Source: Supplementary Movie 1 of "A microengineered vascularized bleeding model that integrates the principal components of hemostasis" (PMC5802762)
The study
The authors build a microfluidic device with a channel lined by cultured human endothelial cells and a pneumatic valve that mechanically opens a wound in its side. They perfuse human whole blood through it, image the wound, and test how blood and endothelial components behave there.

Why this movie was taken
It is the basic demonstration of the device with healthy donor blood. Endothelial cells carry a plasma membrane stain (blue), platelets are labelled with anti-CD41 (red), and fluorescent fibrinogen (green) reports fibrinogen/fibrin. Red blood cells are not fluorescently labelled. The vascular channel (150 µm wide) runs horizontally at the top; the wound channel opens below it and leads to an outlet. Control experiments used umbilical vein endothelial cells (HUVECs) and a shear rate of 500 s⁻¹; the movie legend does not restate either. Confocal time lapse, about one frame every 10 s, with a printed clock in seconds; the file opens with a title card. Scale bar 50 µm.

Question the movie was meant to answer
After the wound is opened, what do platelets, fibrin(ogen), endothelial cells and blood flow do at the opening and in the wound channel over time?

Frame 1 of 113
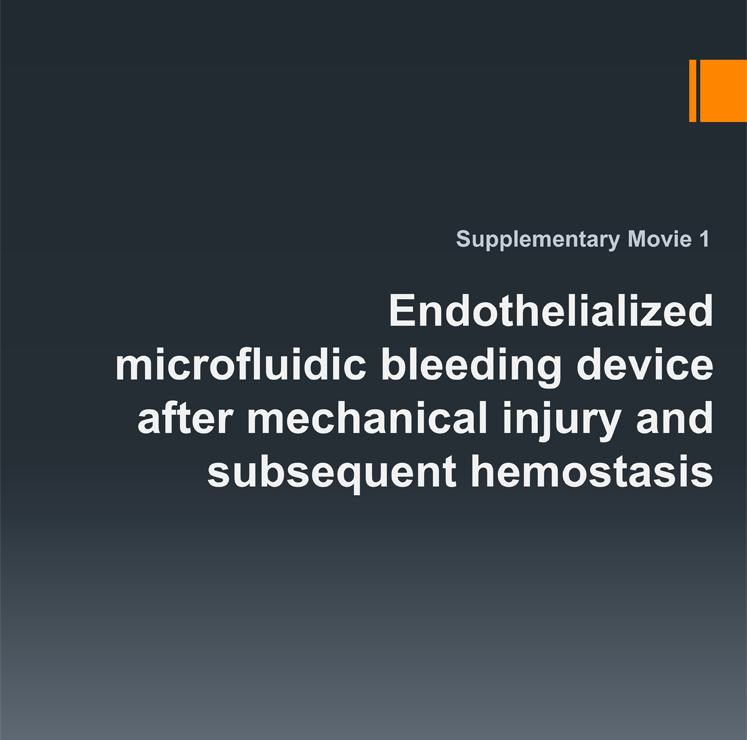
The system is a small engineered blood vessel: human endothelial cells line a channel carrying whole blood, with a pneumatic valve in its side wall that can tear the lining open. Intact endothelium normally keeps blood fluid by releasing nitric oxide and prostacyclin, which restrain platelets, and by displaying thrombomodulin and heparan sulfate, which restrain coagulation. A breach removes that protection locally and gives blood a low-pressure escape route. From other work, platelets then adhere through von Willebrand factor and exposed matrix, activate, and bind fibrinogen through αIIbβ3 to hold one another together, while thrombin converts fibrinogen to fibrin that stabilises the plug. Anti-CD41 labels the αIIb subunit, so it reports where platelets collect whether or not they are activated. Labelled fibrinogen reports both the soluble protein and fibrin, so only local build-up or fibres will suggest deposition. Unlabelled red cells can be inferred only as dark shapes.

The experiment asks whether these parts together can seal the opening and stop blood leaving through the wound channel. This frame is only a title card, announcing mechanical injury and subsequent hemostasis; it shows no cells, blood or wound, so the system's starting state cannot yet be judged.

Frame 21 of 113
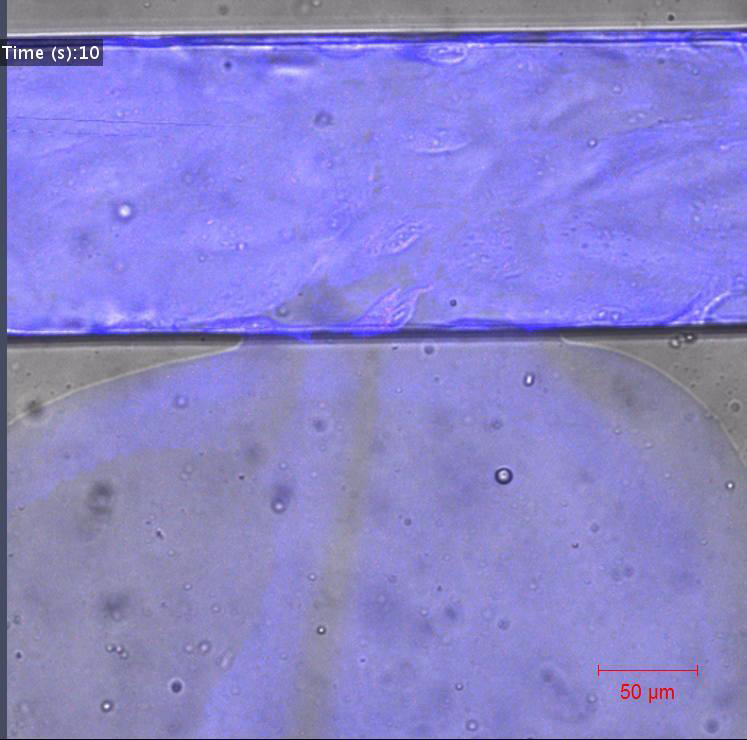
The vessel has not started to bleed, probably because whole blood has not yet reached it rather than because the wound is still closed. At 10 s endothelial cells cover almost all of the channel, with stained membrane forming an almost continuous lining along both side walls. Beside the wall facing the wound channel, however, an unstained wedge about 75 µm long and up to 30 µm deep breaks the layer, next to a few raised, spindle-shaped cells. In companion movies of this study the lining is unbroken before injury and shows a similar wedge after it, so the tear has probably already been made, though a gap left in the monolayer cannot be excluded.

The wall line still spans the mouth of the wound, and no packed red cells, fibrin(ogen) build-up or platelet aggregate is visible on either side. Faint CD41-channel signal over the raised cells might be a few adherent platelets, but could equally be nonspecific. The wound channel also carries weak, sharp-edged sheets of membrane stain; in this device type the side channel is coated with type I collagen (PMC13671985), so dye held by that coating is likelier than a second living lining.

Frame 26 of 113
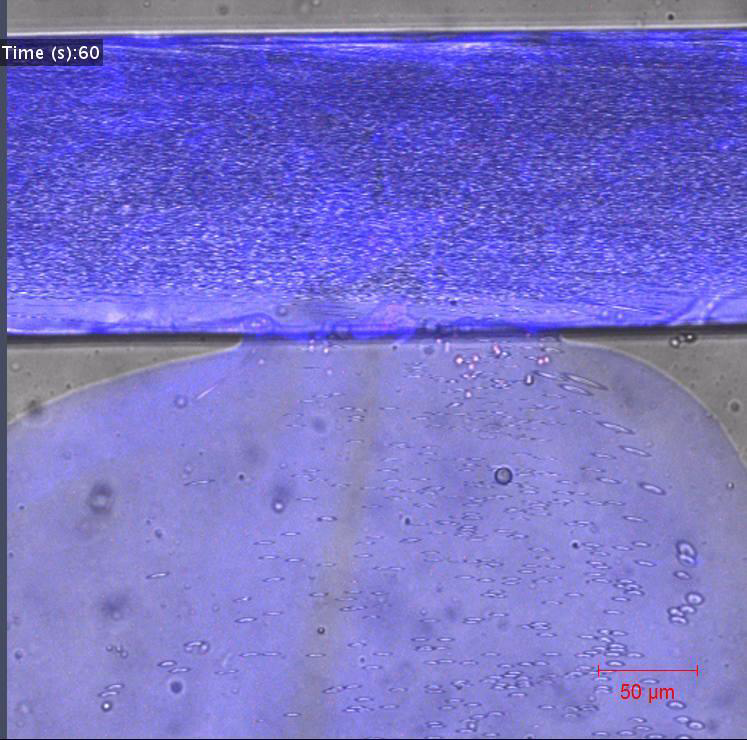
Bleeding has begun: whole blood now fills the vessel, and red cells escape through the mouth of the wound. At 10 s the vessel held almost no blood cells, so the opening probably stood ready and only awaited blood. Dense moving red cells arrive by 40 s, when a few are already in the wound channel, and escaped cells become far more numerous by 60 s. Some near its far edge are rounded and clustered, suggesting slow flow there.

Platelets begin collecting within this window: two CD41-positive dots lie just inside the mouth at 50 s and roughly a dozen by 60 s, probably single platelets or tiny aggregates caught on exposed, adhesive surfaces such as the collagen coating of the side channel. They are scattered and block nothing, and no fibrin(ogen) build-up is visible, so adhesion appears to precede coagulation. The wall line still spans the mouth, so blood probably passes above or below it. Red cells stay sparse beside the vessel wall there, consistent with a cell-poor layer that, in other flowing blood, concentrates platelets.

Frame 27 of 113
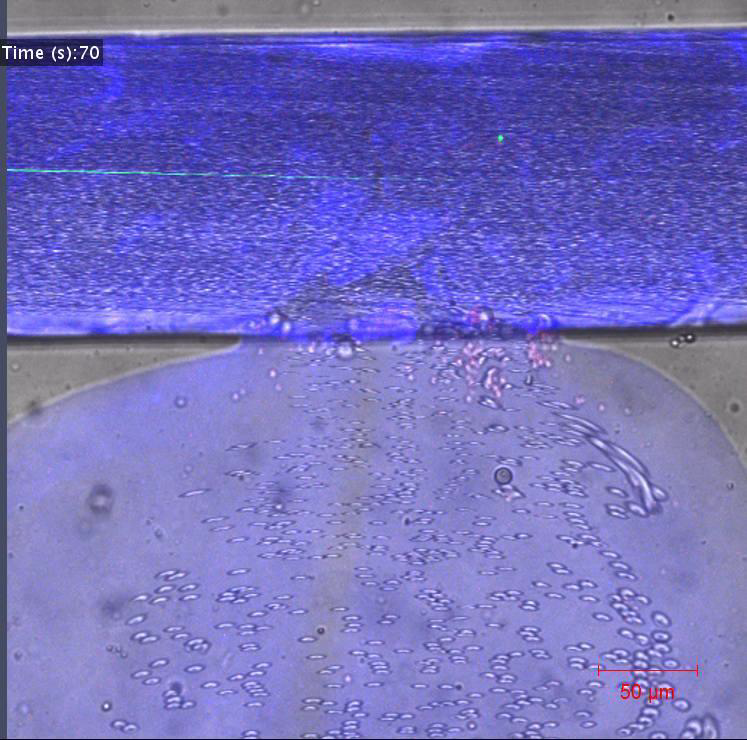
Bleeding intensifies while primary hemostasis gains a foothold. Red cells now stream through most of the mouth and fan across the wound channel. They look flattened near the opening and rounder farther out, probably because flow slows as the channel widens and scan distortion lessens. The long, curved cells near the far wall may be moving differently, perhaps in an eddy.

Platelets are recruiting one another: the scattered CD41-positive dots of 60 s have become small clusters, mainly in the same half of the mouth, just inside the wound. Local ADP and thromboxane A2 probably drive this, but the clusters do not yet stop the leak.

The endothelial wound does not visibly spread: the inner margin of the unstained wedge lies where it was at 10 s. What changes is its wound-side edge, where the raised, spindle-shaped cells now appear as a flat remnant against the lip, probably pressed down by the outflow, so more of the gap is uncovered. Rounded cells or blebs flank it. A straight fibrinogen-positive streak lies along the vessel flow, away from the wound; it could be a fibrin strand or a fast-moving labelled clump, so it does not yet show clotting at the opening.

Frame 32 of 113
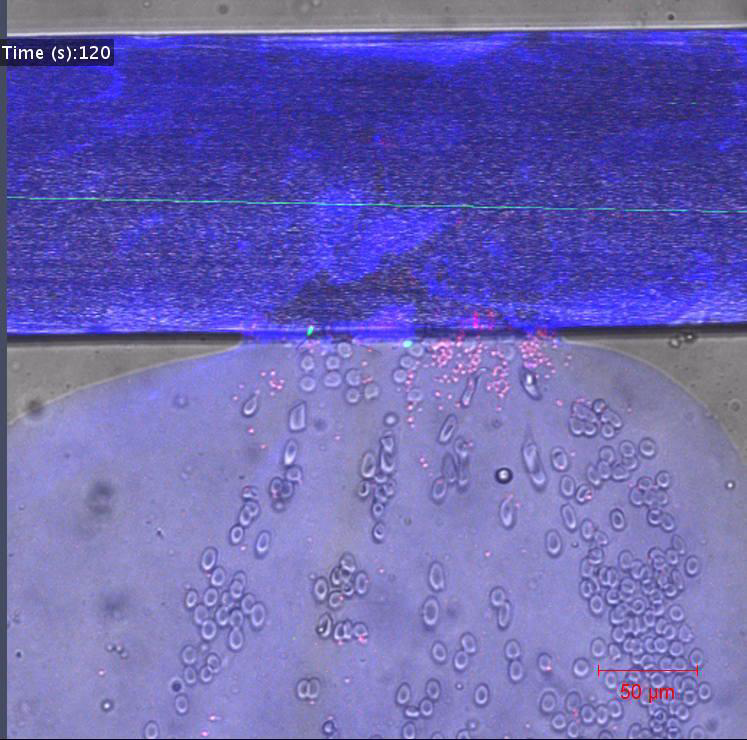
Bleeding is slowing but has not stopped, probably because platelets are narrowing the escape route. Red-cell shape gives rough speed: cells outrunning the scan look flattened, cells nearly matching it are drawn into streaks, and slow cells look round. Streaked cells spread from the flanks toward the centre by 110 s, and by 120 s escaping cells are sparser and mostly round or mildly stretched. Vessel flow still looks fast, so the resistance is probably local, although outlet back-pressure could contribute. The long cells I attributed to an eddy were therefore more likely moving at intermediate speed.

CD41-positive clusters grow quickly by 80 s, then more gradually, chiefly in the same half of the mouth. In the other half, red-cell-sized round cells lodge just inside. Two compact fibrinogen foci appear at the mouth, one persisting from 110 s: perhaps early fibrin or captured aggregates, but not a mesh. The vessel streak vanished and reappeared elsewhere, favouring passing clumps over a fibrin strand. The endothelial gap persists without clear expansion.

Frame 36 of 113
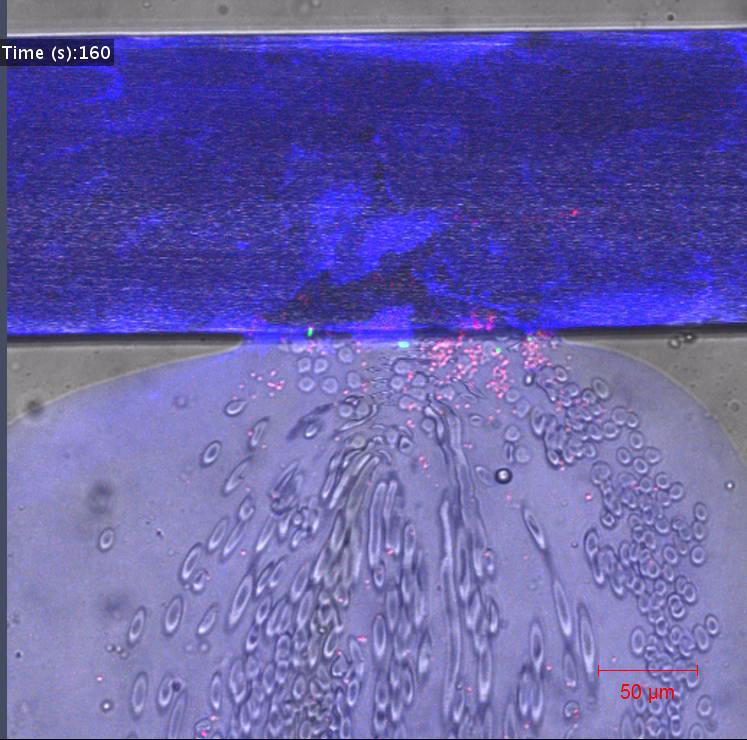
The slowdown at 120 s was temporary: the wound leaks briskly again, and its main escape route keeps moving. Red cells are sparse and mostly round at 130 s. They re-emerge in greater numbers by 140 s, then form a fast jet from the platelet-rich half of the mouth at 150 s, with flattened cells at its core and streaked cells around it. By 160 s the fast core lies nearer the mouth's centre, while red cells in the former path are round and crowded, so flow there has slowed.

The CD41-positive clusters neither visibly detach nor expand much, which weakens my view that their growth alone explained the slowdown. The early plug is probably porous, with gaps opening or clogging above or below the focal plane as loosely held cells shift; changes in driving pressure could contribute, but would not alone explain the moving jet.

The two fibrinogen foci persist and a small third appears among the platelets. Without a visible fibrin mesh, the plug is probably still poorly reinforced. The endothelial gap is little changed.

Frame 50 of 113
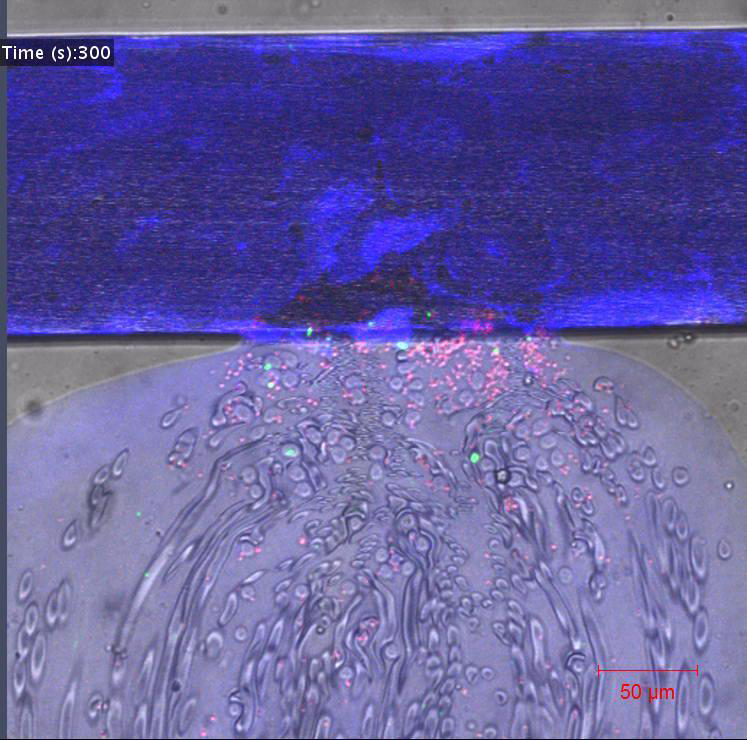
The wound is still bleeding at 300 s. The platelet plug is being reinforced but remains leaky, and escape is no longer one wandering jet: by 180 s red cells stream across nearly the whole wound channel. By 300 s finely rippled, fast-moving cells mark at least two routes, one through the mouth's centre and another beside a break between platelet clusters. This supports a porous plug that diverts flow around resistant patches.

CD41-positive platelets now dot the other half of the mouth, and small clusters hold position farther downstream, while the original mass thickens only modestly. New fibrinogen foci lodge in the wound channel from about 200 s; several, including one downstream of the main mass from 230 s, stay in place to 300 s despite the flow, so they are anchored, perhaps early fibrin or fibrinogen-coated aggregates. No fibres are visible.

Platelets also catch briefly on the vessel floor: a CD41-positive thread about 75 µm long, brightest at one end, lies along the flow near the gap from 160 to 200 s and is gone by 210 s. It is probably a platelet-decorated von Willebrand factor string, which other activated endothelium is known to anchor (PMC11584422), but that protein is not stained.

Round red cells sit among fast streams, so some are probably stuck or trapped, and my reading of roundness as slow local flow was too simple. The endothelial gap persists, with sparse CD41 dots and a few fibrinogen foci at its edge.

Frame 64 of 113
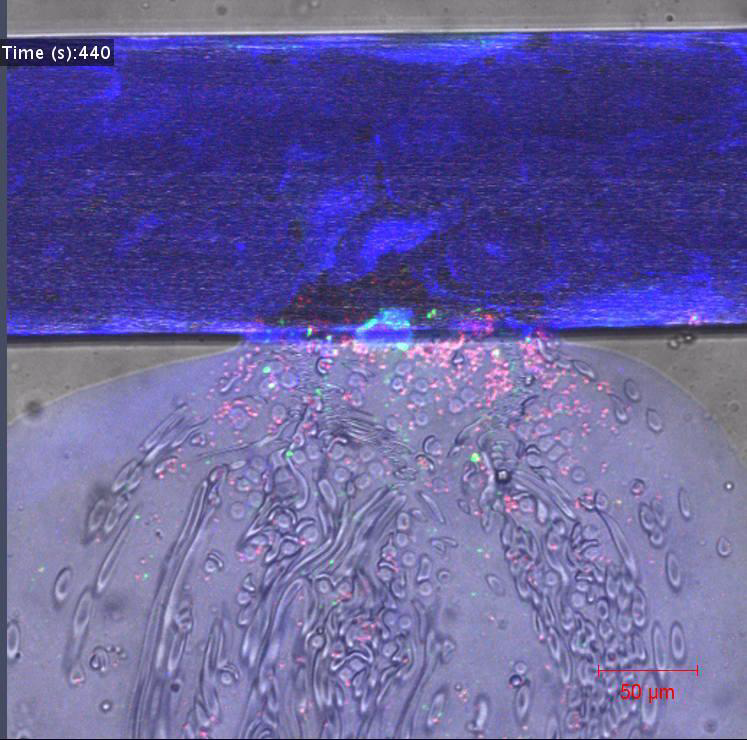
Coagulation now seems to be joining the platelet response, while bleeding continues through narrower routes. Fibrinogen signal builds steadily over the membrane-stained endothelial remnant at the lip, from one spot at 300 s to most of it by 440 s, and more foci appear along the nearby edge of the gap. Damaged endothelial cells can expose tissue factor and procoagulant phospholipid, and in a companion movie annexin V binds cells around such a wound, so local thrombin is probably laying down fibrin there; fibrinogen binding to or entering injured cells could look similar, and no fibres are resolved. Deposition is not confined to the lip: fibrinogen specks also gather on the vessel wall directly opposite the mouth, faintly at first and clearly by 440 s, so cells there may be injured or activated too.

CD41-positive platelets consolidate modestly and fill more of the band just inside the centre of the mouth. Escape slackens around 410 s, when red cells downstream are crowded and round, then quickens again at 420 s, so pores still open and close. The fast central stream of 300 s is replaced by one displaced away from the main platelet mass, while the leak at the break between clusters persists. A red-cell-poor lane separates the two downstream, suggesting the plug resists flow better at its centre. Two fibrinogen foci in the wound channel stay anchored throughout.

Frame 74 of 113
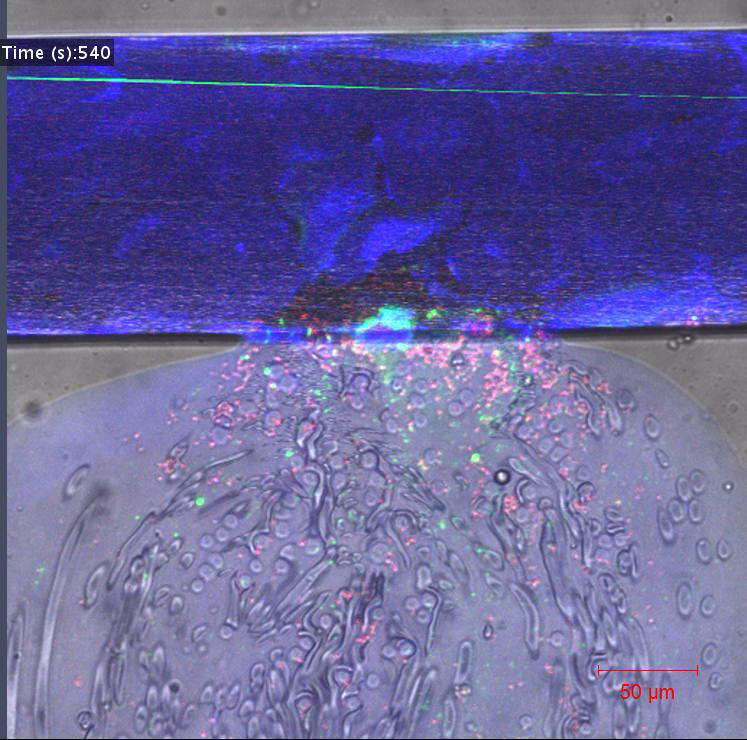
Coagulation is spreading from the lip into the plug itself. The fibrinogen signal brightens on the endothelial remnant, and a speckled haze just downstream of it, barely detectable at 440 s, is clear by about 490 s. By 540 s it extends between the remnant and the long-anchored focus and into the break between platelet clusters. This is the sheltered, red-cell-poor zone, where thrombin is probably washed away less readily and activated platelets offer procoagulant surfaces. Fine fibrin is the likeliest reading, though no fibres are resolved and fibrinogen-coated platelets could contribute.

Elsewhere capture continues: a new fibrinogen focus appears in the other half at 470 s, creeps about 15 µm downstream, then holds position from 510 to 540 s, as a loosely tethered aggregate would. Platelet clusters there thicken slightly, and fibrinogen keeps building on the vessel wall opposite the mouth.

Bleeding persists. Rippled fast cells still leave through the less-plugged half, and streaked cells beside the main platelet mass. Escaped cells look sparser at 540 s, but were dense at 520 s, so this is not yet sealing. Vessel-length fibrinogen streaks come and go, again favouring passing clumps.

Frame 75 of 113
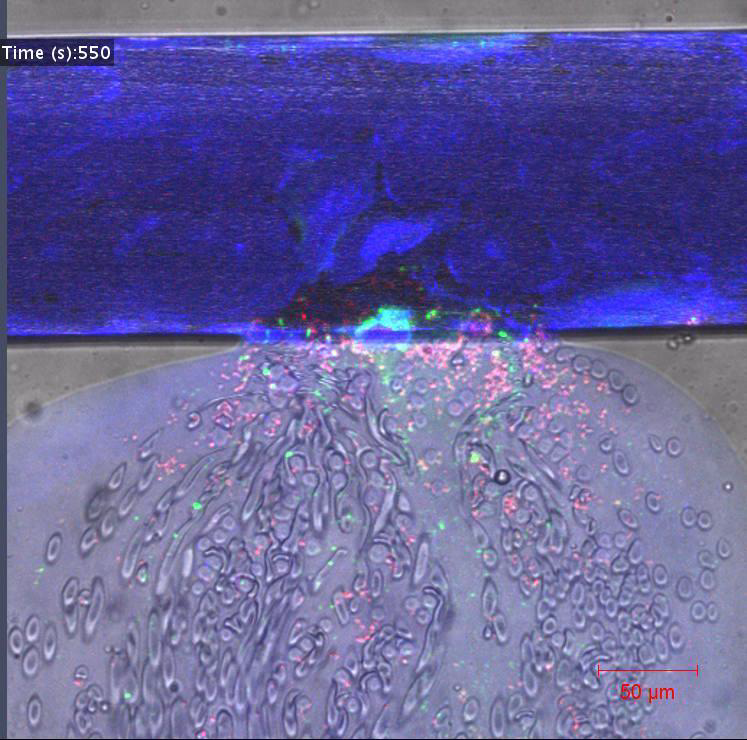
Blood still escapes by two routes separated by the resistant centre of the plug, but it probably leaves more slowly than at 540 s. Rippled, fast red cells in the less-plugged half now occupy only a short zone just inside the mouth, and beyond it streaked cells fan outward. Beside the main platelet mass, many of the long streaks give way to oval, crowded cells. So many escaped cells remain that this is not sealing, and earlier swings caution against reading one 10 s step as lasting.

Platelet clusters, the fibrinogen haze and the anchored foci largely hold their positions, so no visible growth explains the change. Small shifts in the plug's pores or in driving pressure are likelier. The hazy central lane stays red-cell-poor, consistent with a stable barrier upstream. The endothelial gap is unchanged, and the vessel-length fibrinogen streak is gone, as expected of passing material.

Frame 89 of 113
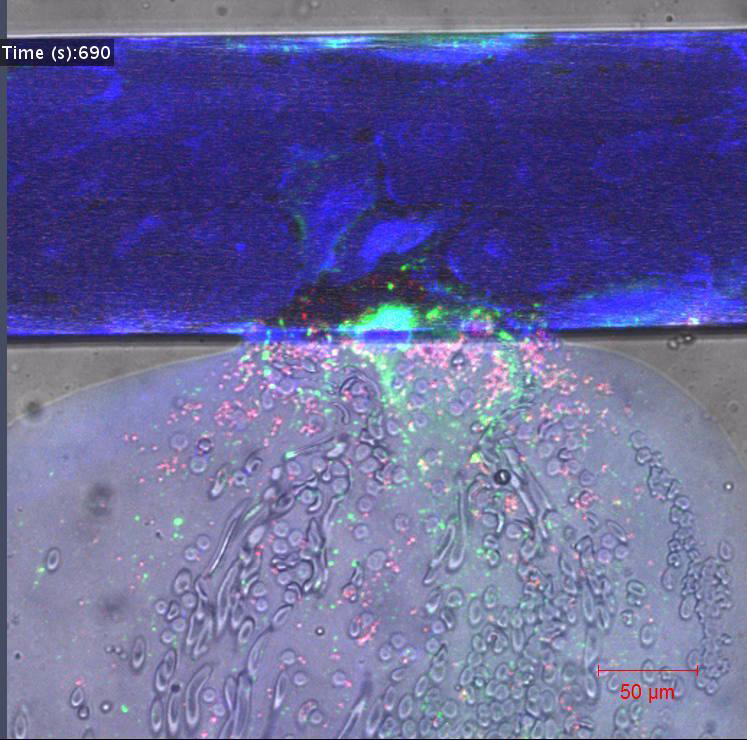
Fibrin formation and continued platelet capture are probably now reinforcing the plug along its leak paths, and the leak is narrowing without sealing. The fibrinogen haze brightens progressively into two arms, one below the endothelial remnant and one through the break between platelet clusters. Thrombin generated on activated platelets probably drives this, although fibrinogen-coated platelets could contribute and no clear mesh is resolved. The main CD41-positive mass no longer expands, but clusters in the less-plugged half, where most blood still escapes, grow by roughly a third. The fibrinogen focus there slips another 13 µm downstream by 580 s and then stays fixed.

Blood loss falls unevenly. The leak through the break nearly clears of red cells at 600 s, then reopens by 620 s; rippled fast cells persist in the other half until 670 s, but by 690 s escaping cells there are fewer, streaked or round. The previously red-cell-poor lane fills downstream with crowded cells, so its emptiness was not reliable evidence of a stable barrier.

Fibrinogen also outlines endothelial edges bordering the gap and spreads along the vessel wall opposite the mouth and beside it, suggesting deposition on injured, activated or retracting cells. The vessel still carries fast flow, so the clot has not occluded it.

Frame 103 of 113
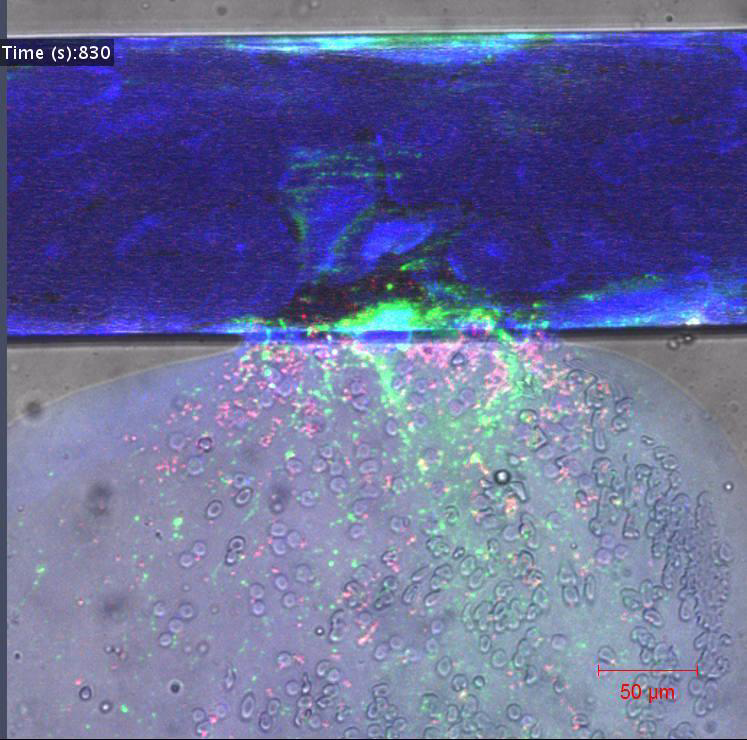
The wound approaches hemostasis: the leak through the less-plugged half closes, leaving at most slow seepage beside the main platelet mass. Closure is not steady. Streaked red cells surge again at 710 s, so the decline at 690 s was temporary. They then thin out, and finely rippled cells still pass near the lip at 780 s, but by 810 s only sparse, round cells remain there. On the other side, a few streaked cells persist at 810 s, giving way to crowded, mildly deformed cells by 830 s.

The main CD41-positive mass stays constant, while signal in the closing half still rises a little. Fibrinogen signal appears in the closing path and both arms merge into a denser haze. Fibrin is therefore probably plugging the pores platelets left open, with late platelet capture helping, although a pressure change could contribute.

Fibrinogen-positive strands aligned with flow become distinct from about 740 s over endothelium between the gap and the opposite wall. Unlike the passing streaks, they keep one end fixed and lengthen from it, so they are attached, probably fibrin drawn out by the current. Signal on both vessel walls, building for minutes opposite and beside the mouth, now strengthens further. Coagulation thus extends well beyond the wound, while the vessel's lumen appears to remain open.

